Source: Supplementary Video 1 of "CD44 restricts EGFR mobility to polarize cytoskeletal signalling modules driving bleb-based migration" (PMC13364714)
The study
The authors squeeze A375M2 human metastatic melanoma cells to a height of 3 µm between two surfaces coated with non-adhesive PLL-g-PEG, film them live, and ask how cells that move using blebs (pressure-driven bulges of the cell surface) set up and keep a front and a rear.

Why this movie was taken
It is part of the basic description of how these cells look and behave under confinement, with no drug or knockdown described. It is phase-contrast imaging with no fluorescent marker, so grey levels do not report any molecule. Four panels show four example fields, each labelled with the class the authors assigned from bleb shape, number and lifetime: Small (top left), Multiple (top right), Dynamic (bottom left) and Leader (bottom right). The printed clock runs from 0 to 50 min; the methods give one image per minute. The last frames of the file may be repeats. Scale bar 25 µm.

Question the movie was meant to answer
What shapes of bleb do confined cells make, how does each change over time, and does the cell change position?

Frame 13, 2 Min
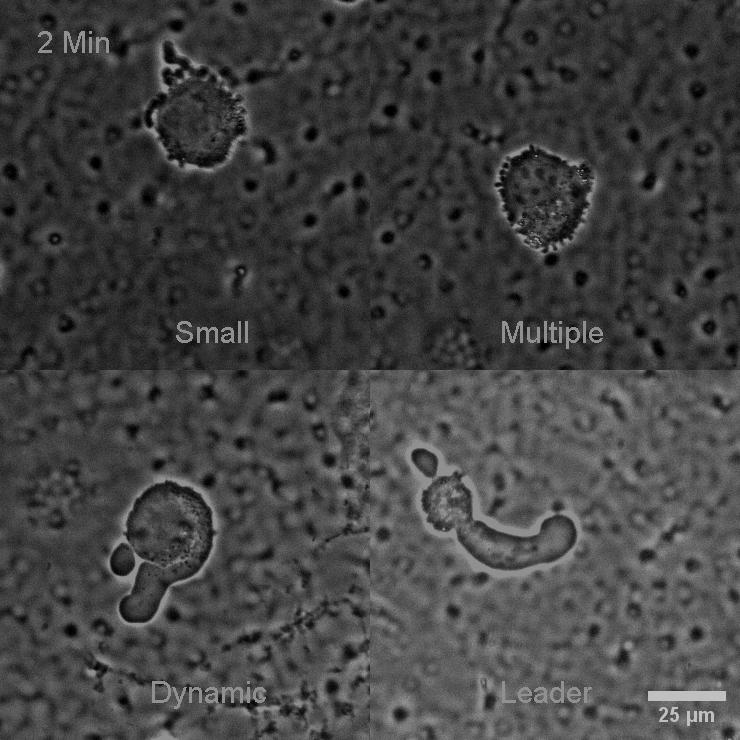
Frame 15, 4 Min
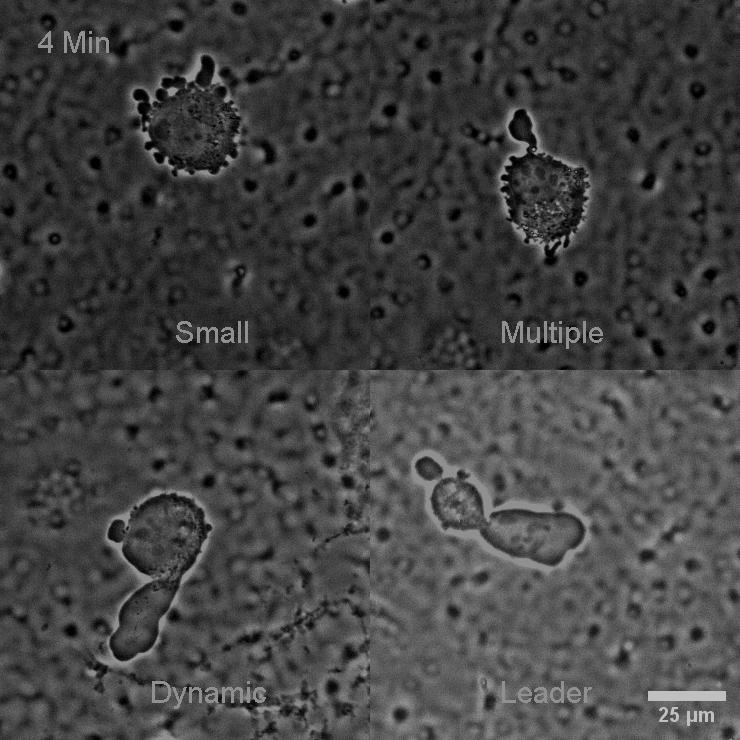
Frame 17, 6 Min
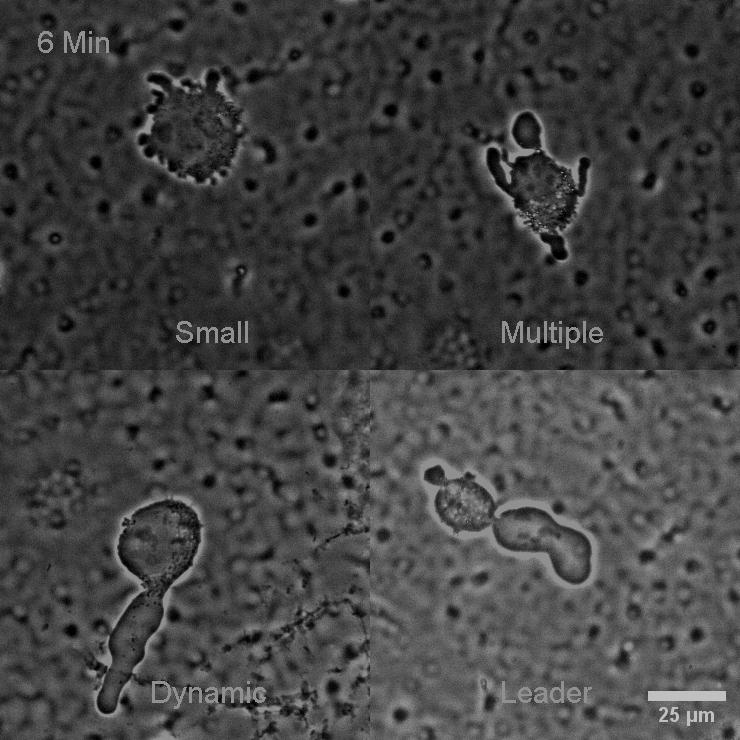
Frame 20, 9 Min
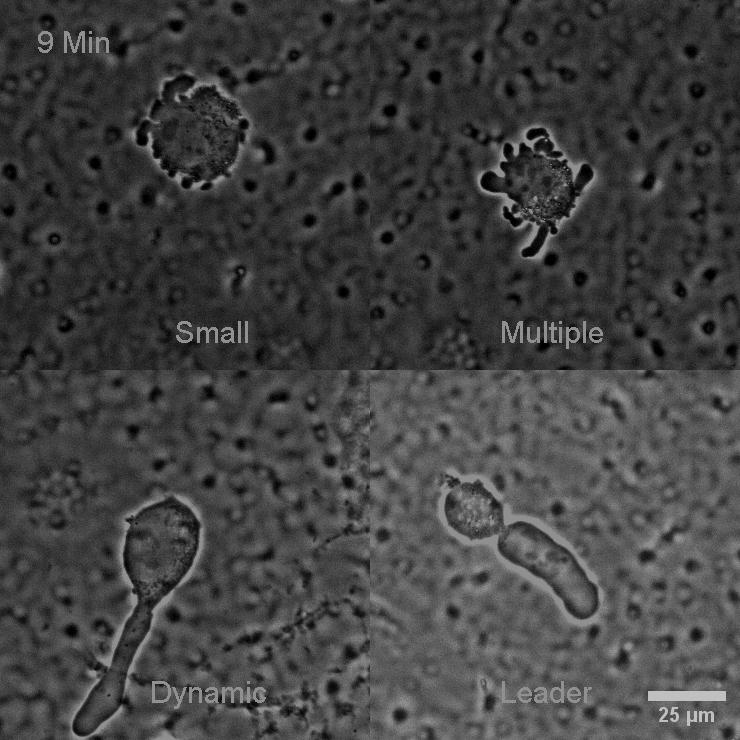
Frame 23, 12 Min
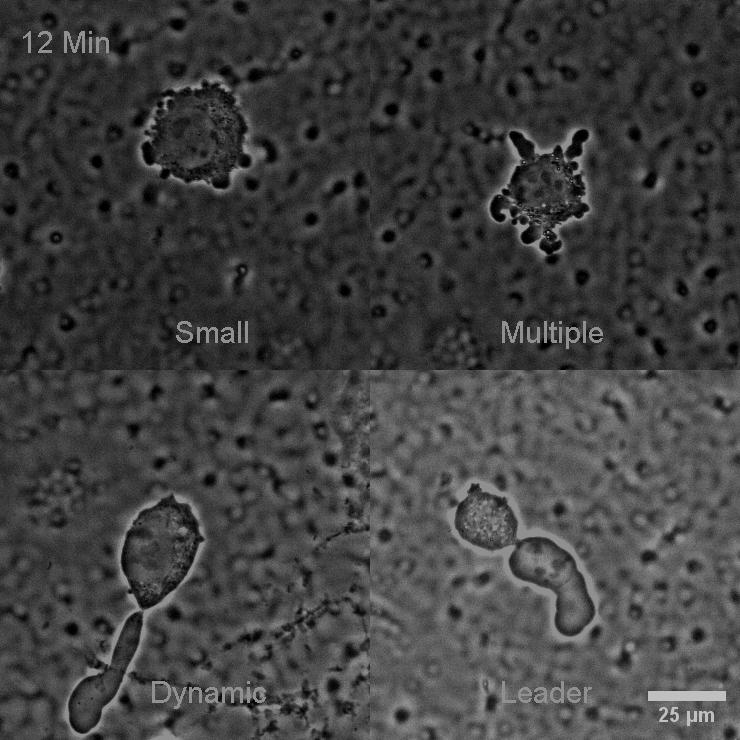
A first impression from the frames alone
The Leader's nucleus probably sits inside its front instead of in the granular rear. Seen: dark inclusions in a granule-free pale zone pass into the bleb by 1-2 min and stay ahead of the neck through most of the movie, resembling the inclusions in the bodies of the other cells. The rear compartment is granular with no clear pale zone. Inference: these are nucleoli and the nucleus has passed the neck. Because the nucleus then lies next to a constriction, it could act as a plug or valve that limits backflow and helps this front outlast the others. Earlier notes cite work saying leader blebs of A375 cells usually exclude the nucleus, so this may be a variant. No DNA marker is present.

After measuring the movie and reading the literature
Nucleus rides in one cell's leading bleb
In the one example cell that moves with a long-lived bulge at its front, the nucleus (judged by appearance, with no DNA label) seems to slip into that bulge in the first two minutes and stay there, while in five of nine comparable cells it seems to stay at the back.

No DNA or nuclear-envelope marker exists in the opened files, so the identity of the structure is inferred from phase contrast alone, and the proposed function could not be tested.

A confined melanoma cell moving by a leader bleb is usually described as a round body with nucleus and organelles, joined by a thin neck to an almost empty bleb. The Leader in this film does not look like that. At 0-1 min a pale zone runs from the body into the bleb base without a tight neck. By 2 min a neck has closed behind it, and a pale region with broad dark patches lies in the bleb. The patches are ahead of the neck in every later frame viewed. The rear is granular: bright pixels 22-23% against about 10% in the bleb in the two frames with clean outlines, with a smaller difference in three frames where the outline leaked. A few dark spots also lie farther forward, so the automatic count supports the picture only loosely. The three other cells of the movie show such patches in a pale area inside the body, with clear elongated blebs.

I read this as the nucleus having slipped into this cell's bleb as it formed, about 88% likely. A control-siRNA cell in Video 14 looks the same, with a visible distal edge to the pale body, and a rescue cell probably does. In all, 2 of 9 single-bleb cells clearly and 1 probably carry the nucleus ahead; 5 of 9 appear to keep it in the body and 1 is unclear. These are display cells, and Video 14 is too short to confirm leader lifetime, so no frequency follows.

The idea that the nucleus acts as a plug that makes the front last is not supported. Three control cells with the nucleus apparently behind show an elongated bleb at early, middle and late frames, and in the Leader the neck opens at 45-50 min while the bleb persists. In its favour, granules do not flood forward then. A broad bleb base drawing the nucleus in fits equally well.

The passages and figures I read do not mention nuclear position; Fig. 1a shows this cell too small to judge. Fig. 7, which covers Video 14, was not opened. The nearest paper opened says leader blebs of A375 cells "generally excluded the nucleus" (PMC4522647). What remains is an exception to that rule. In such a cell, a "cell body centroid" would follow a sac without its nucleus. A live DNA dye with bleb lifetime scored by nuclear side would settle both questions.

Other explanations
1. Vacuoles, lysosomes or mitochondrial clusters carried into the bleb (about 8%). For: small sharp dots do enter bleb bases in Video 3 DMSO and Video 14 CD44-siRNA2+GFP. Against: the Leader's patches are broad, grey and in one pale zone, and the body would then show no nucleus.

2. Surface folds or debris seen through the cell (about 2%). Against: the patches travel with the cell while background specks stay put.

3. Nucleus hidden under granules in the rear body (this overlaps with rival 1, about 5%). Against: nuclei are plainly visible in other bodies at this height.

4. Nucleus straddling the neck (under 5% for 4-43 min; plausible at 0-1 min). Against: the neck is very thin in frames 15-54.

5. For the functional claim, reversed cause: a wide bleb base draws the nucleus in, or nuclear side is incidental. Compatible with all that is seen and likelier than the plug; untested.

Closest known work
Nearest paper opened: PMC4522647 (passages). Confined A375 cells make one large sausage-shaped bleb with a thin neck that "generally excluded the nucleus", with membranous organelles largely kept in the body and a proposed diffusion barrier at the neck. Same cell family, bleb and neck. What is left as new: individual cells (2 clear, 1 probable of 9) in which the nucleus appears inside the bleb, with entry seen in one. "Generally" already allows such exceptions, so the rule is not overturned.

PMC12933115 (passages): same laboratory, nuclear-envelope rupture in melanoma cells at 3 um; nuclear position relative to a leader bleb not found in the passages read.

PMC8253594 and PMC8423822, passages: A375-M2 leader-bleb and channel migration; no nuclear position in a bleb found in passages read.

PMC4328143 (abstract in search only, not opened): zebrafish stable-bleb cells; nuclear position not checked.

From memory, untested: Logue-laboratory work on emerin, lamin A and nuclear stiffness in leader-bleb migration, which may already describe nuclear movement into leader blebs. Searches did not return it.

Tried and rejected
Two automatic outlines from the halo failed in most frames. Marker-based watershed gave usable outlines of both compartments only in frames 16 and 31, and of the bleb only in 20, 45 and 49; frames 13-15, 17, 18, 22, 25, 28, 36, 40, 51, 54 and 55 were rejected, so there is no continuous track of the patches. Lifetime by nuclear side: not testable with 9 selected cells. Searches for a nuclear plug or piston in blebs gave nothing close. A bright particle in the Video 14 control-siRNA cell lies over the bleb base in frames 7-8 and over the body in frames 12-13; it may be outside the cell and was not used.

